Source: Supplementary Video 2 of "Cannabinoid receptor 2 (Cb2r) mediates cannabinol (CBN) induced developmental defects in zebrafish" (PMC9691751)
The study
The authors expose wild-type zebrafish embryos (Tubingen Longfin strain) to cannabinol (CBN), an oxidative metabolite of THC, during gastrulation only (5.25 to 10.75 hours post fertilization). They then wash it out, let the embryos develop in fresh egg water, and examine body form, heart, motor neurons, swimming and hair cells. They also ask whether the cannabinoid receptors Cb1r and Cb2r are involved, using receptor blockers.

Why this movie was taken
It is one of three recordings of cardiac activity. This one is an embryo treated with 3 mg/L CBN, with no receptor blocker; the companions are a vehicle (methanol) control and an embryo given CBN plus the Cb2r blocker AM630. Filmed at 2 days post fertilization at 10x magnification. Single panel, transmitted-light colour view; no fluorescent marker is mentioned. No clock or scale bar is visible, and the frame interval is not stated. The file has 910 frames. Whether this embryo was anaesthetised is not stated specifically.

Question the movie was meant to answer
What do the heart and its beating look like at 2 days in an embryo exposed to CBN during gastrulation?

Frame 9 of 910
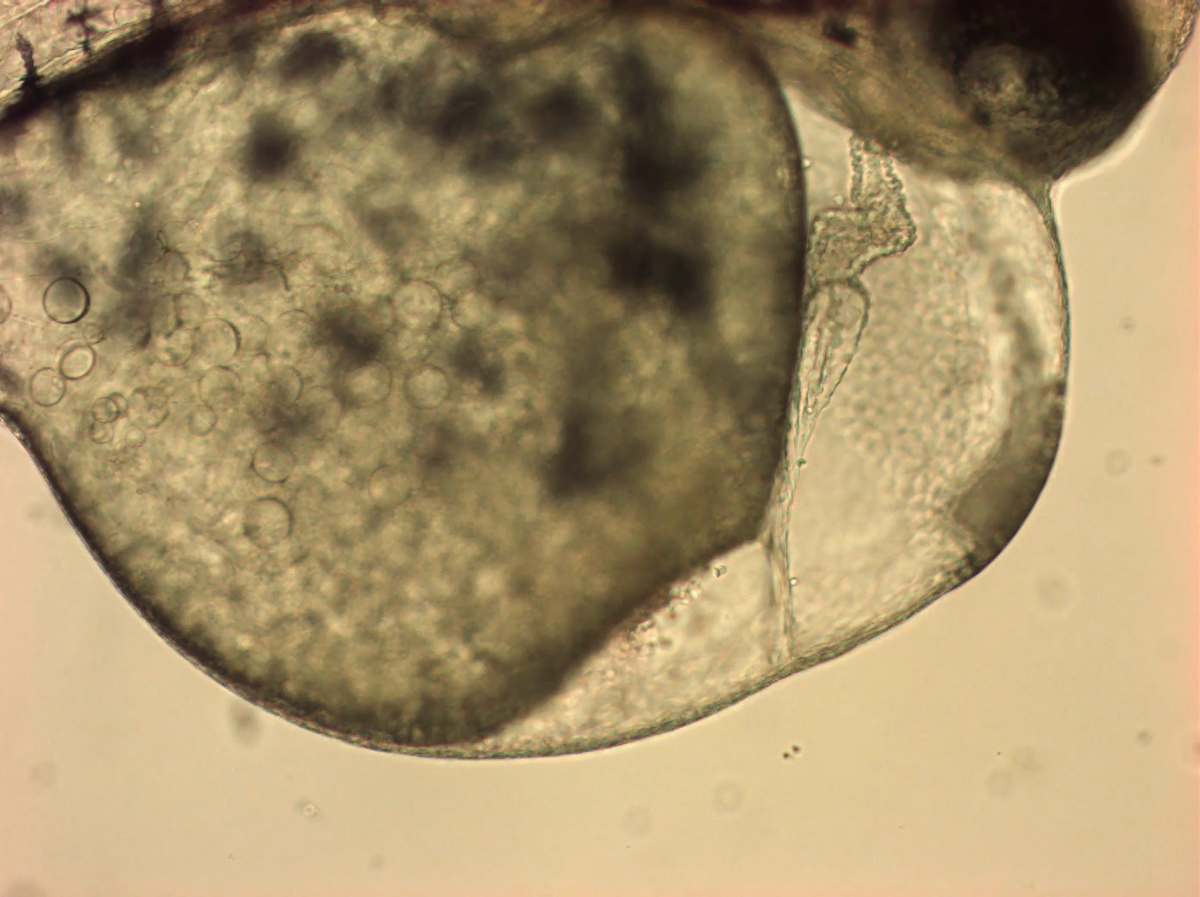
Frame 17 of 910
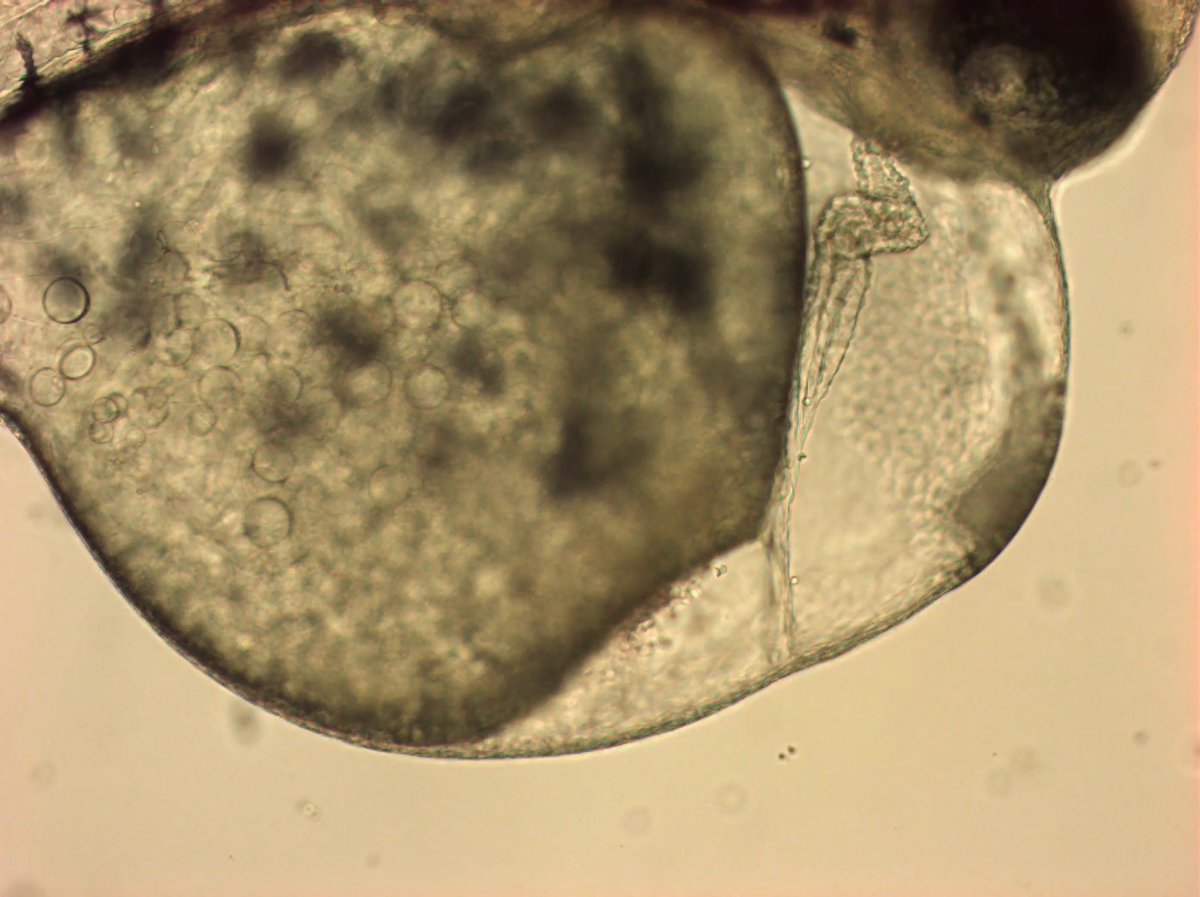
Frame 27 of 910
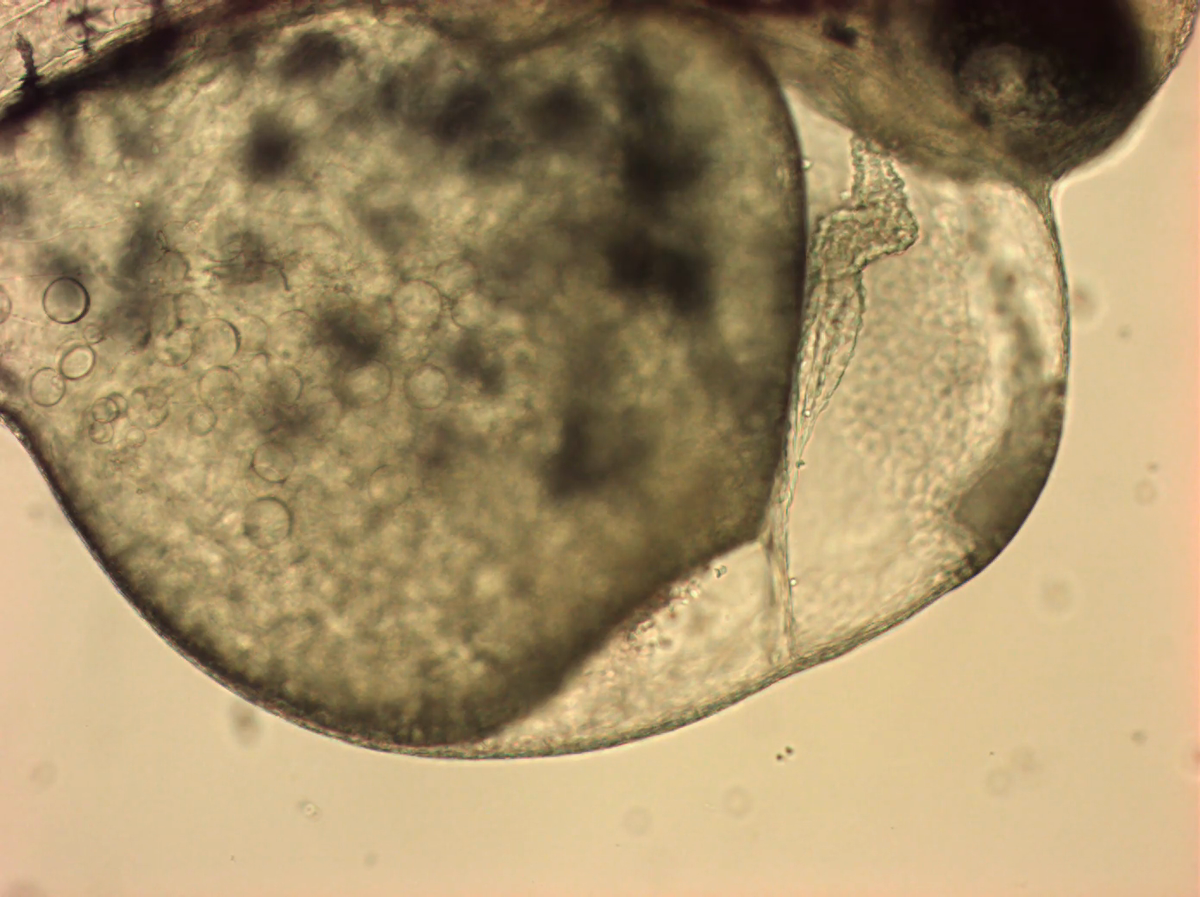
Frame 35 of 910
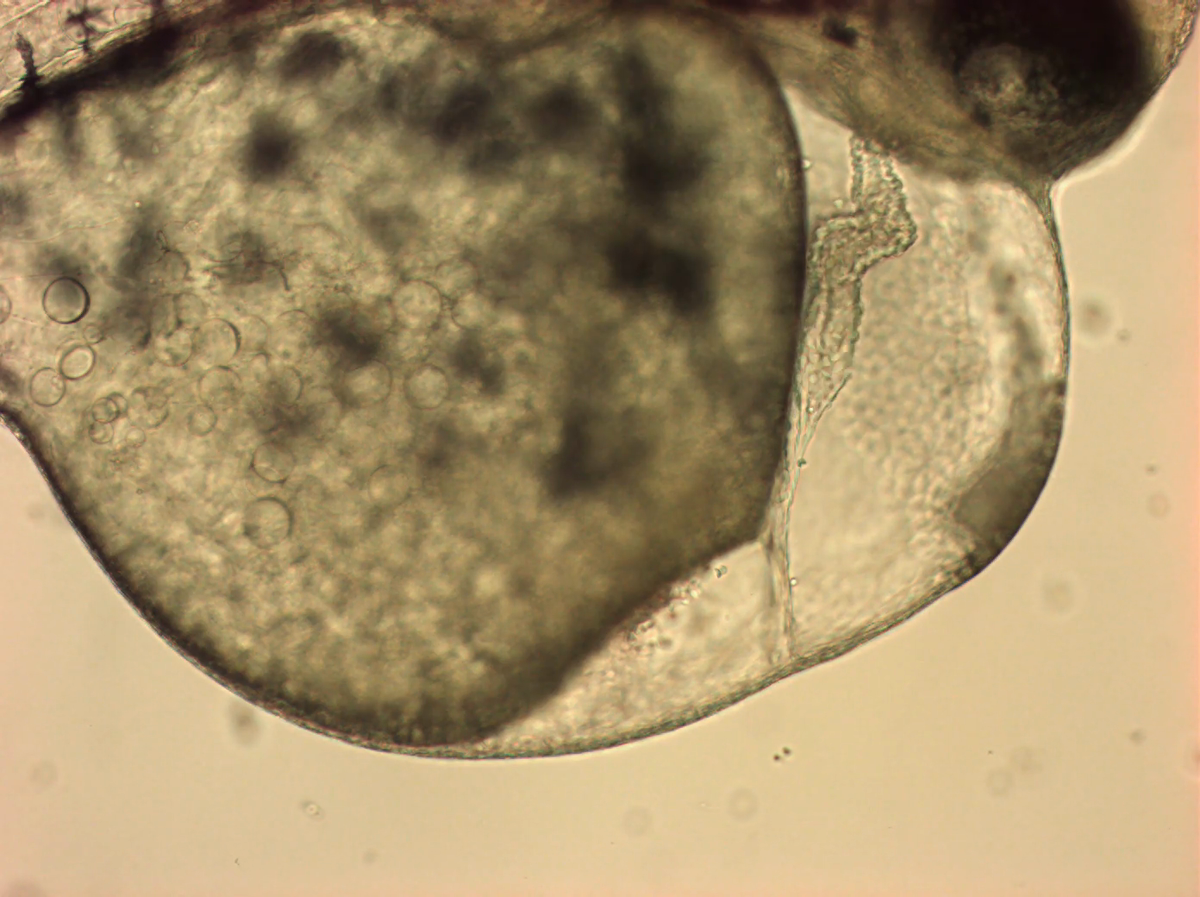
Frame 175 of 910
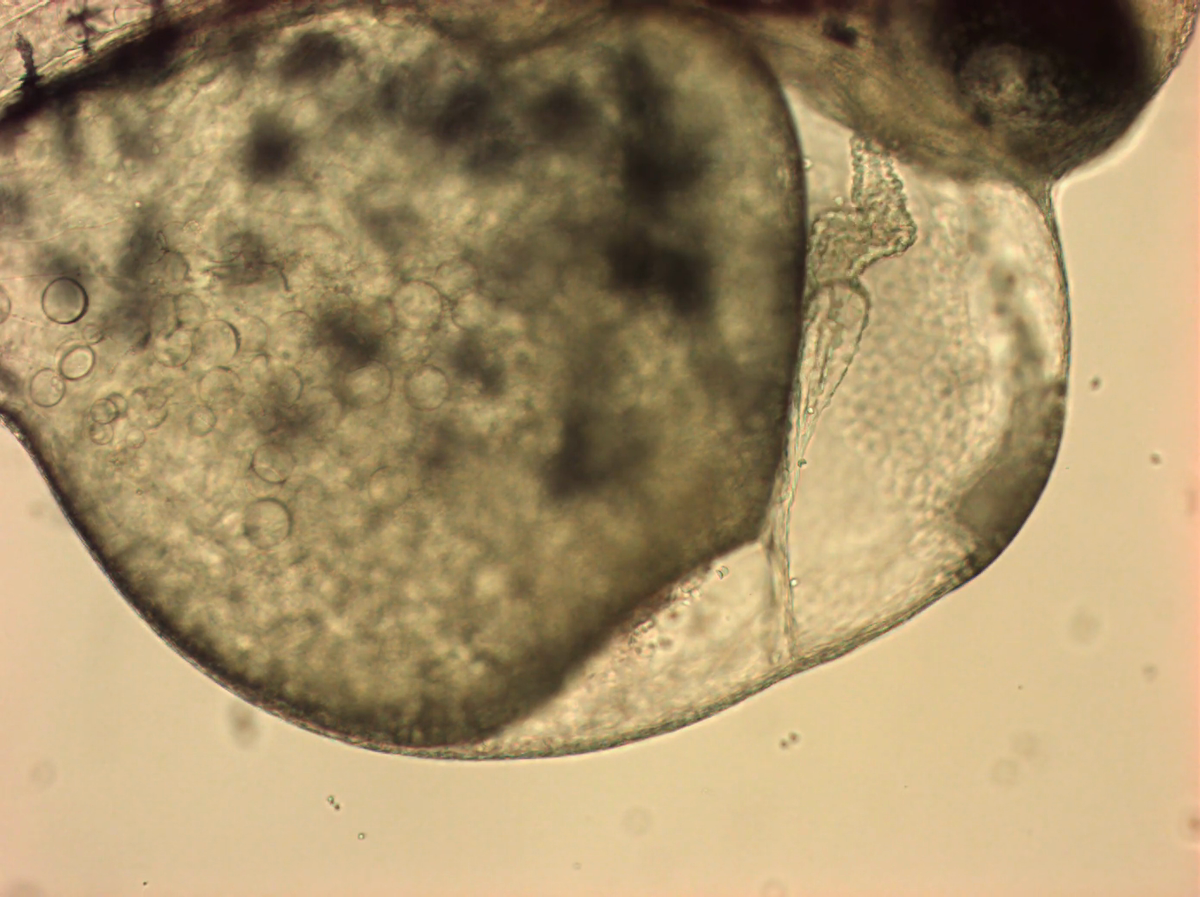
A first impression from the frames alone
The atrium contracts like a travelling wave, with little visible atrioventricular delay. Frames show the atrium's widest part in mid-chamber (104, 338, 701), then against the junction (9, 175, 442, 475, 571, 801). At 805 the rounded end is still present although the ventricle has already begun to compact. Most of the atrium-to-ventricle lag of about 7 frames therefore seems to be spent crossing the atrium. Established: the early zebrafish heart tube contracts as a slow peristaltic wave, and the later atrioventricular canal adds a delay that lets the atrium empty. Inference: this 2-day heart may have kept tube-stage conduction. That would be an immature conduction pattern, not just a normal sequence in a stretched heart, and it weakens the summary's suggestion that canal identity was set normally. Passive fluid displacement could also shape the bulge, so wall motion is only a proxy for excitation.

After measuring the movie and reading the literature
Atrial wave is real; missing pause is unproven
In one cannabinol-exposed embryo the atrium squeezed as a wave toward the ventricle on every one of 27 beats, but a similar wave shows in the control and receptor-blocker movies, and the recording is too coarse to say whether the normal pause before the ventricle is present or missing.

The decisive tests, electrical or calcium maps and canal staining in several embryos, cannot be made from these movies. What follows is wall motion in one embryo, with one control and one AM630 embryo for comparison.

The first reader saw a bulge climb the atrium and proposed that this two-day heart, exposed to cannabinol during gastrulation, still beats like an early tube with little pause between chambers.

The bulge is real. The outer atrial wall steps outward first near the venous end and later toward the junction in 27 of 27 beats, by far more than the drift. The reader's frames fall at the right moments.

Whether a pause is missing is not resolved. Crossing the traced atrium takes 4 frames. The ventricular wall first moves 4 frames later, its shoulder collapses after 6 and its far tip moves after 8. In at least 24 of 26 beats the traced atrium takes 42% or less of the lag to shoulder collapse, so 'most' is not supported by that measure; by first ventricular motion it is about half. Yet the ventricular landmarks are also far away. Allowing for distance, a steady wave would arrive only 0 to 2.7 frames earlier, and real samples come every 2 frames. The edge does slow at the junction, but the junction is moving. These data show neither a normal pause nor its absence.

The wave itself is not special to this embryo. In the control and the AM630 embryo, blood clears from the venous side first and the junction last, in 0.16 and 0.11 of a cycle, against 0.12 for the wall wave here. Against an ordinary reading, the wave is 1.5-2 times slower in frames, and the junction-to-ventricle interval, 0.18 cycle, is the shortest of the three (0.20, with a wide range, and 0.35), though it compares wall collapse with blood emptying. The beat lasts 33.1 frames, against 16.5 and 18.2.

Published calcium maps show that a normal 48-hour heart is activated from the venous end across the atrium and slows at the canal, after an even spread at 36 hours. A travelling atrial wave is thus expected; a thin, slow heart with little visible red blood makes it easy to see. The source paper's text and heart figures give rate and oedema, not contraction order.

I conclude that the wave is genuine and of a known kind, most likely ordinary (about 60%). Retained tube-stage conduction is untested, not excluded (about 20%), and nothing here ties it to CBN.

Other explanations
1) Retained tube-stage or delayed conduction, about 20%. For: wave slow in absolute frames (4.0 against 2.6 and 2.0), about 3 times slower in px/frame if zoom were equal (not known); distance-corrected timing nearly compatible with one steady wave; shortest junction-to-ventricle share. Against: similar share of the cycle as companions; edge slows at the junction; collapse of shoulder and tip later than a steady wave predicts, by 2-3 frames.
2) Passive fluid bolus, about 15% as main cause and likely contributing. For: the tracked event is an OUTWARD step with slow inward return. Against: ordered inward return follows it along the mid-atrium.
3) General slowing by low rate or MS222, about 5% alone. The Methods give 0.02% MS222 for 2 dpf imaging, not specifically for these videos; it should also affect the control.

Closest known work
Nearest: PMC2430899 (passages opened), calcium maps: linear conduction at 20-24 hpf; by 48 hpf activation crosses the atrium and slows sharply at the AV canal; cloche, santa, valentine and slipjig lack the delay. Same: atrium activated from sinus venosus to canal. Differs: calcium, not wall motion; no CBN.
PMC5747520 (opened): even, peristalsis-like spread at 36 hpf; fast chambers and slow canal by 52 hpf. Wild type, contraction uncoupled.
PMC8371477 (opened): review; AV delay by 48 hpf, lost on notch1b or neuregulin knockdown.
PMC8583368 (opened): rnf2 mutants with altered canal markers and conduction.
PMC6043604 (opened): THC/CBD in gastrulation; slower hearts and oedema; no AV timing in the passages read.
Left as new: only a wall-motion description of this wave in one CBN embryo.

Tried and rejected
Motion-energy kymographs in all three movies: confounded by blood and refilling. Redness along whole atrial lines gave 3.5 frames in control and 2.1 in AM630; there, junction emptying preceded peak ventricular redness by only about 1 frame in both, a companion measure with no long pause. Venous region-of-interest timing was inconsistent from beat to beat. Wall tracking below y=400 was unreliable; rows 364-394 start almost together, so the wave is not resolved there, and row 346 had tracking failures. No mm/s: no scale or frame rate. My first draft claimed wall timing contradicted a missing delay; the distance check does not support that and it is withdrawn.

